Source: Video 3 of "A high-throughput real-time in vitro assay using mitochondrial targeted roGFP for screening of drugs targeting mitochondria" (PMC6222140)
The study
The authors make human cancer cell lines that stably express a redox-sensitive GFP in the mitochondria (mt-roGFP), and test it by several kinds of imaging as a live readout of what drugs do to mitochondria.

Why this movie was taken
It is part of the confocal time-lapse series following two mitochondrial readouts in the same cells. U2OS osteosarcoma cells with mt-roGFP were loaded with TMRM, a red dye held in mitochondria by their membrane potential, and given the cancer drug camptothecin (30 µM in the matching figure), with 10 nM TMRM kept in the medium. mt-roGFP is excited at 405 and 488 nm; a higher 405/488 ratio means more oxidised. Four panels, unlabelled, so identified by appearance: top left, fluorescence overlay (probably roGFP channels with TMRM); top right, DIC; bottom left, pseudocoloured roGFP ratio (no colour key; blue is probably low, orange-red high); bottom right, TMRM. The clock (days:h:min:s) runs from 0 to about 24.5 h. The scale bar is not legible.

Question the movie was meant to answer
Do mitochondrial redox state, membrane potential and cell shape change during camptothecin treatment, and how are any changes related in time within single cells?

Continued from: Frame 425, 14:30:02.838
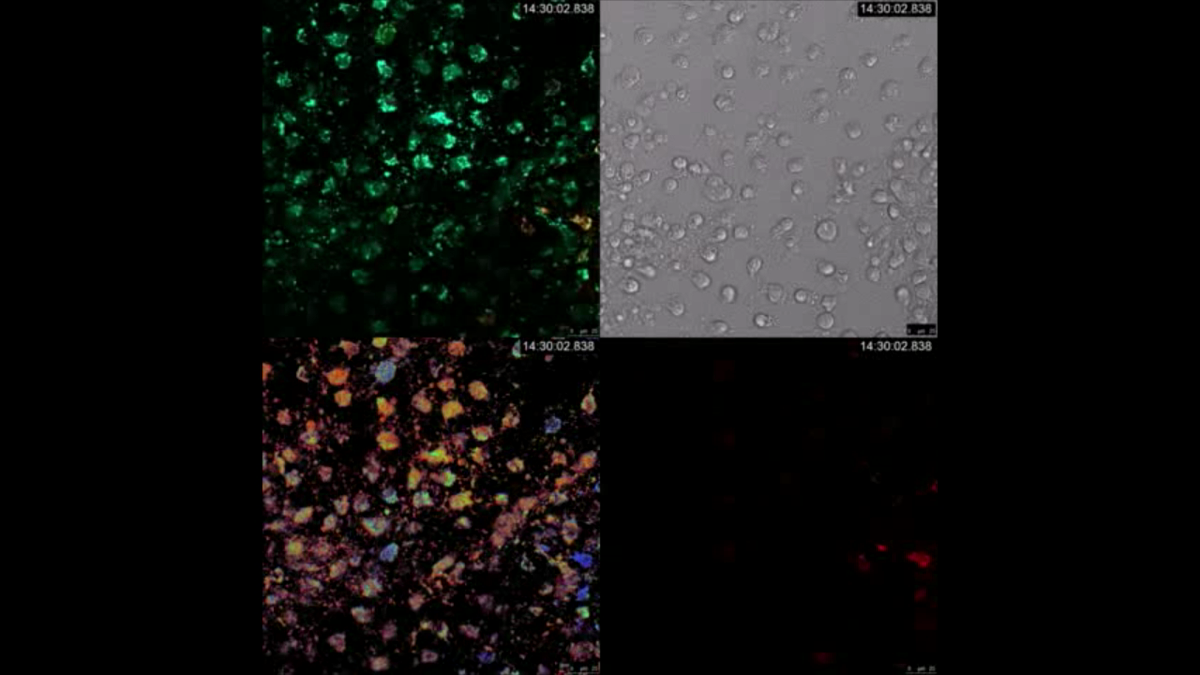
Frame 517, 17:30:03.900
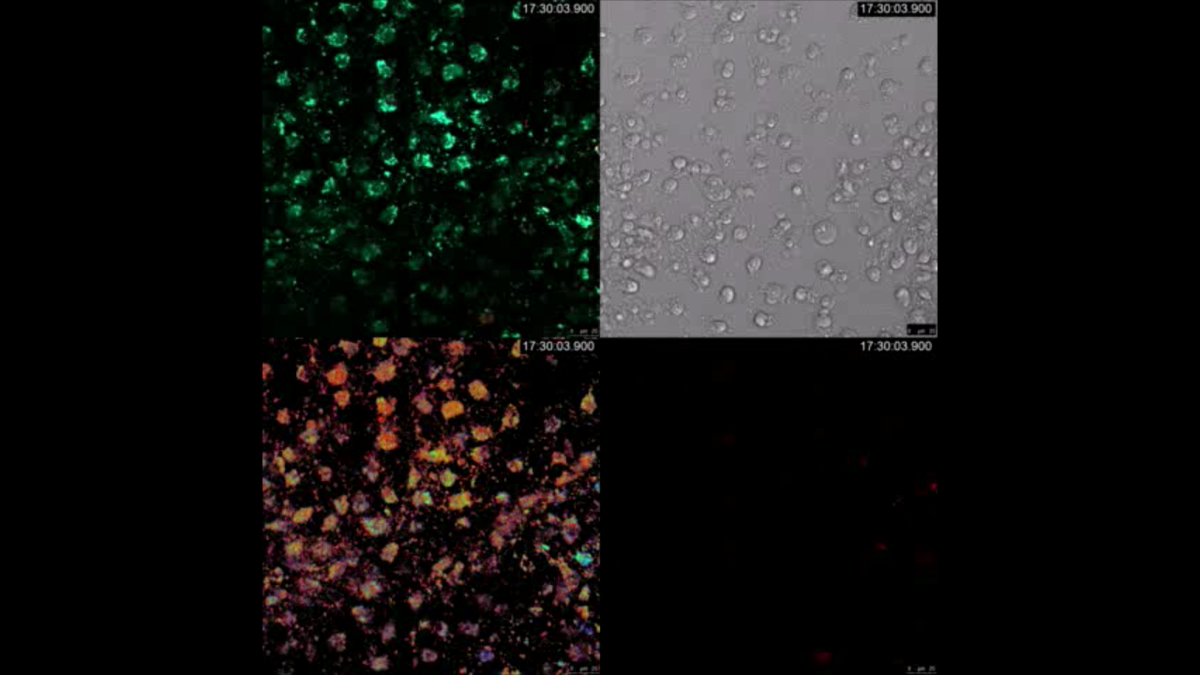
The last charged cells are now losing mitochondrial potential, and their oxidation completes the sequence seen across the population. In the side cluster, the brightest remaining cell keeps strong TMRM until about 16 h and loses nearly all of it between 16 and 17 h, while its roGFP doubles in brightness. Its ratio stays low through 16.5 h, then starts to rise by 17 h. A cell beside it loses TMRM by about 15–15.5 h and oxidises soon after. These lags of an hour or less lie at the short end of those seen so far, but two cells that depolarised at 12–12.5 h took 1.5–2 h, so being a late holdout does not clearly mean a smaller reducing reserve.

The upper and central cells that began oxidising by 14 h climb gradually and level off by about 16 h. Cells already high barely change, consistent with a plateau. One cell near the lower edge still holds TMRM and a low ratio.

In DIC, one large rounded cell swells and loses contrast, perhaps as its membrane fails, while an upper cell breaks into bleb-like pieces. Most bodies persist.

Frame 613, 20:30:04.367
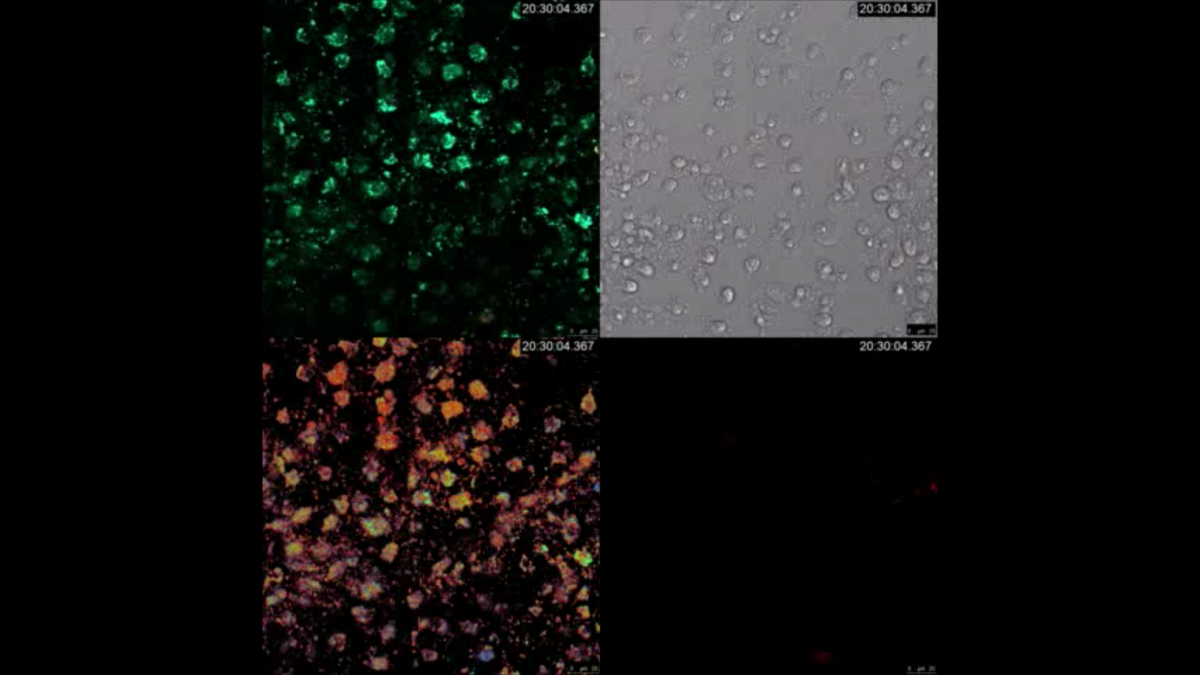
The population has largely settled into a depolarised, oxidised end state, and only the last cells to lose potential are still changing. The bright side-cluster cell that lost TMRM by 17 h keeps oxidising gradually, going from a low-to-intermediate roGFP ratio to a clearly intermediate one by about 20 h. Its quick onset did not mean a quick finish, so its reducing capacity probably drains over hours. A small charged remnant nearby loses its TMRM by about 19 h and its ratio rises modestly. Most other cells barely change, and their plateaus still differ.

The cell near the lower edge and a small patch at the side of the field still pair TMRM with a low ratio, so the loss of potential is not yet universal.

In DIC, the swollen cell fades into a low-contrast, granular remnant, and several rounded bodies lose their crisp outlines. This suggests secondary necrosis, though no membrane dye confirms it. Clustered roGFP persists, so much of the matrix protein outlasts the loss of cell shape.

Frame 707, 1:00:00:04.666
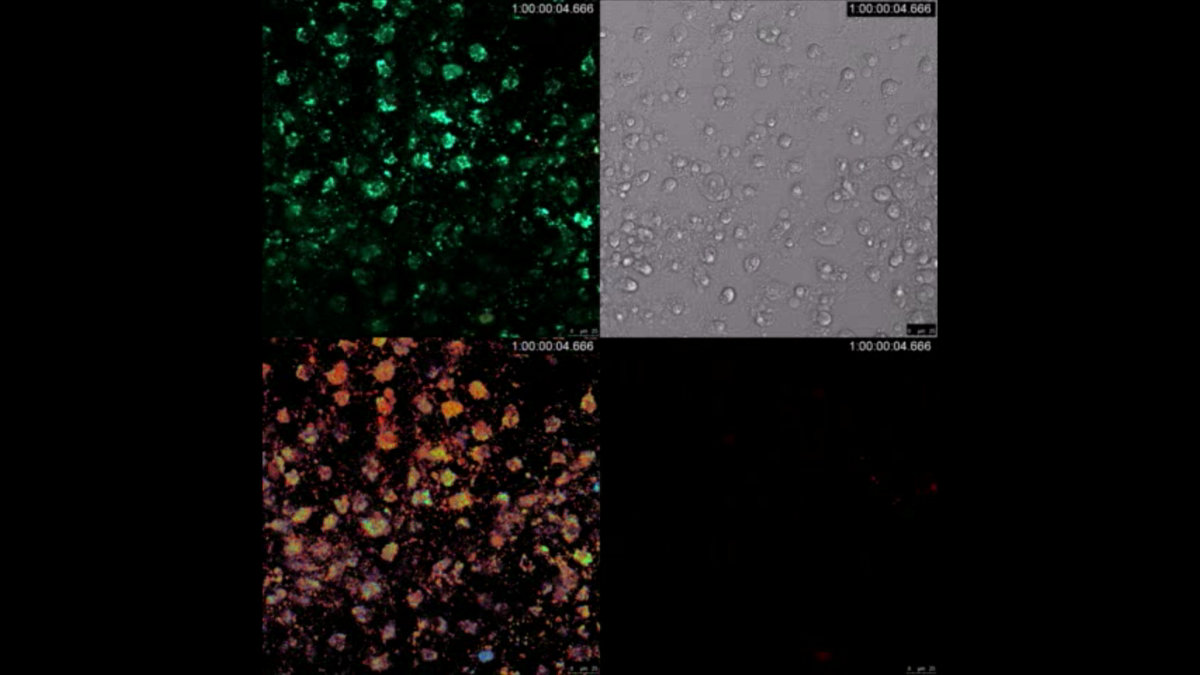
The population stays depolarised and oxidised, so the main activity left is the breakdown of cell bodies. TMRM remains nearly absent, and most roGFP ratios hold their separate plateaus for another 3.5 h. Those differences probably reflect each cell's residual redox balance, or sensor that can no longer respond, because dead cells may simply preserve their last value.

The lower-edge cell and the side patch still pair TMRM with a low ratio, showing that a few mitochondria stay charged a day into treatment. Neither shows a convincing rise in ratio. roGFP in the lower-edge cell brightens by roughly half while its TMRM is about steady, so the brightening does not yet signal loss of potential; a shift in focus or position of the rounded cell could also explain it. Faint TMRM specks near the side cluster are too small to show repolarisation and may be dye bound to fragments.

In DIC, a cell near the side swells into a broad, low-contrast disc between about 20.5 and 22.5 h, while the central-lower cell that had swollen earlier persists as a still flatter disc around a dense remnant. This adds to the case for secondary necrosis, though membrane rupture remains unmeasured.

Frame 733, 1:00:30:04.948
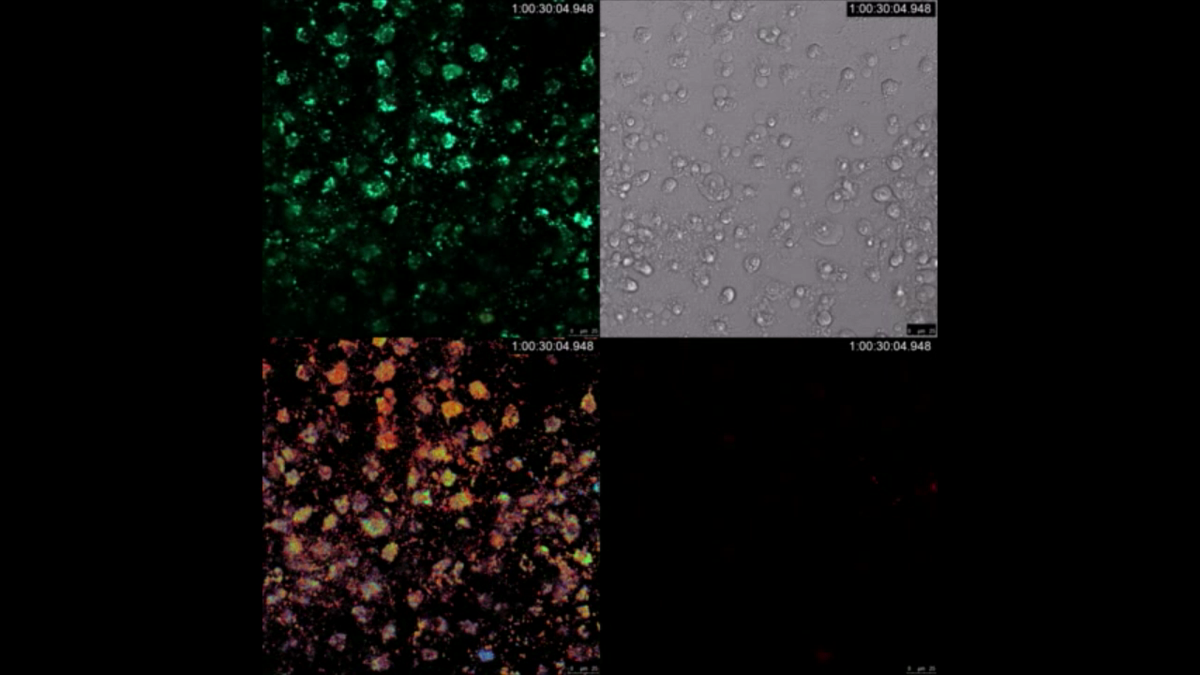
The system has reached its end state: over this last half hour, nearly every cell stays depolarised and the roGFP ratios hold their separate plateaus. The lower-edge cell and the side patch still pair TMRM with a low ratio, and neither oxidises. The lower-edge cell's TMRM may be a little dimmer, but the change is too small to call depolarisation. In DIC the swollen discs and granular bodies persist with little further breakdown.

Across the movie, nearly all cells that could be followed lost potential first and oxidised later: the ratio usually began to rise one to two hours after TMRM fell, within a range of about half an hour to three hours, and was halfway to its plateau after about 2.5 h. Retraction came before either, and blebbing or granularity mostly followed depolarisation. This order fits a collapsing proton gradient draining matrix reducing power, but without an untreated control here, the movie alone cannot assign it to camptothecin.

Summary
In these U2OS cells, respiration maintains the membrane potential that holds TMRM, while NADPH-dependent enzymes keep the matrix glutathione pool, and thus mt-roGFP, reduced. At the start most cells were charged, reduced and spread. Retraction came first: by 1.5–2 h mitochondrial networks covered about 60% of their starting area, drawn in around nuclei, yet most cells still held TMRM. Two cells lost it by 1–2 h and at least four more at 3–3.5 h. Depolarisation then spread cell by cell, reaching about two-thirds of tracked cells by 9.5 h, nine in ten by 11.5 h, and the side cluster's last bright cell at 16–17 h. Oxidation usually began one to two hours after each cell's TMRM fell, and most ratios levelled off by 16–20 h. Afterwards the main change was breakdown: cells blebbed, and some swelled and faded, suggesting secondary necrosis. Two small exceptions, a lower-edge cell and a side patch, kept TMRM and a low ratio at 24.5 h. Loss of the proton gradient that helps mitochondria make NADPH (PMC5742237) would explain this order, but NADPH was not measured.

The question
All three change. In nearly all of about 100 cells that could be followed, potential falls first and roGFP oxidises later. The 3.5 h and 9.5 h frames show it best, with bright roGFP, little TMRM and still-low ratios; by 17.5 h almost every cell is depolarised and oxidised. Even the cell with a raised ratio at the start became more reduced while charged and oxidised again only after losing TMRM at 2–2.5 h. Shape changes in stages: cells retract while charged, blebbing or granularity tends to follow depolarisation, sometimes within an hour and before the ratio rises, and swelling comes late. The movie answers the timing partly: half-hour frames, shifting DIC focus and weak roGFP limit single-cell tracking. Without an untreated control here, it cannot attribute the changes to camptothecin. In the paper's companion resveratrol and EGCG movies, imaged for about 30 h, most ratios stay low, so imaging roGFP alone does not oxidise the cells; but those show no TMRM signal, so dye phototoxicity is not excluded.

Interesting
1. The lag from depolarisation to oxidation varied, from about half an hour to three hours, but did not shorten or lengthen clearly with time. In the companion CCCP and valinomycin movies TMRM vanishes within about 12 minutes and the ratio is rising by 12–24 minutes, so loss of potential can be enough to oxidise the matrix, and much faster. Camptothecin-treated cells may keep a residual gradient below TMRM detection, or other NADPH sources. I am fairly sure of the difference, unsure of the cause. Faster imaging with an NADPH sensor, or adding an uncoupler after TMRM loss, would test this.

2. Cells retracted within two hours while still charged, and neighbours in the side cluster stayed charged longer than most. Retraction could be an early cytoskeletal response or handling stress, and the cluster could reflect local density, shared lineage or cell-cycle stage. Retraction is clear; the causes are guesses. Vehicle controls, a caspase inhibitor and a cell-cycle reporter would help.

3. roGFP roughly doubled in brightness as TMRM left, before the ratio moved. In a companion ionophore movie it also brightens as TMRM drops, minutes before the ratio rises, so the effect does not need apoptosis. Energy transfer to TMRM may quench it, although matrix pH or mitochondrial compaction could contribute. I am sure of the brightening, unsure of its cause. An uncoupler with and without TMRM, plus roGFP lifetime measurements, would separate these and check the ratio for bias.

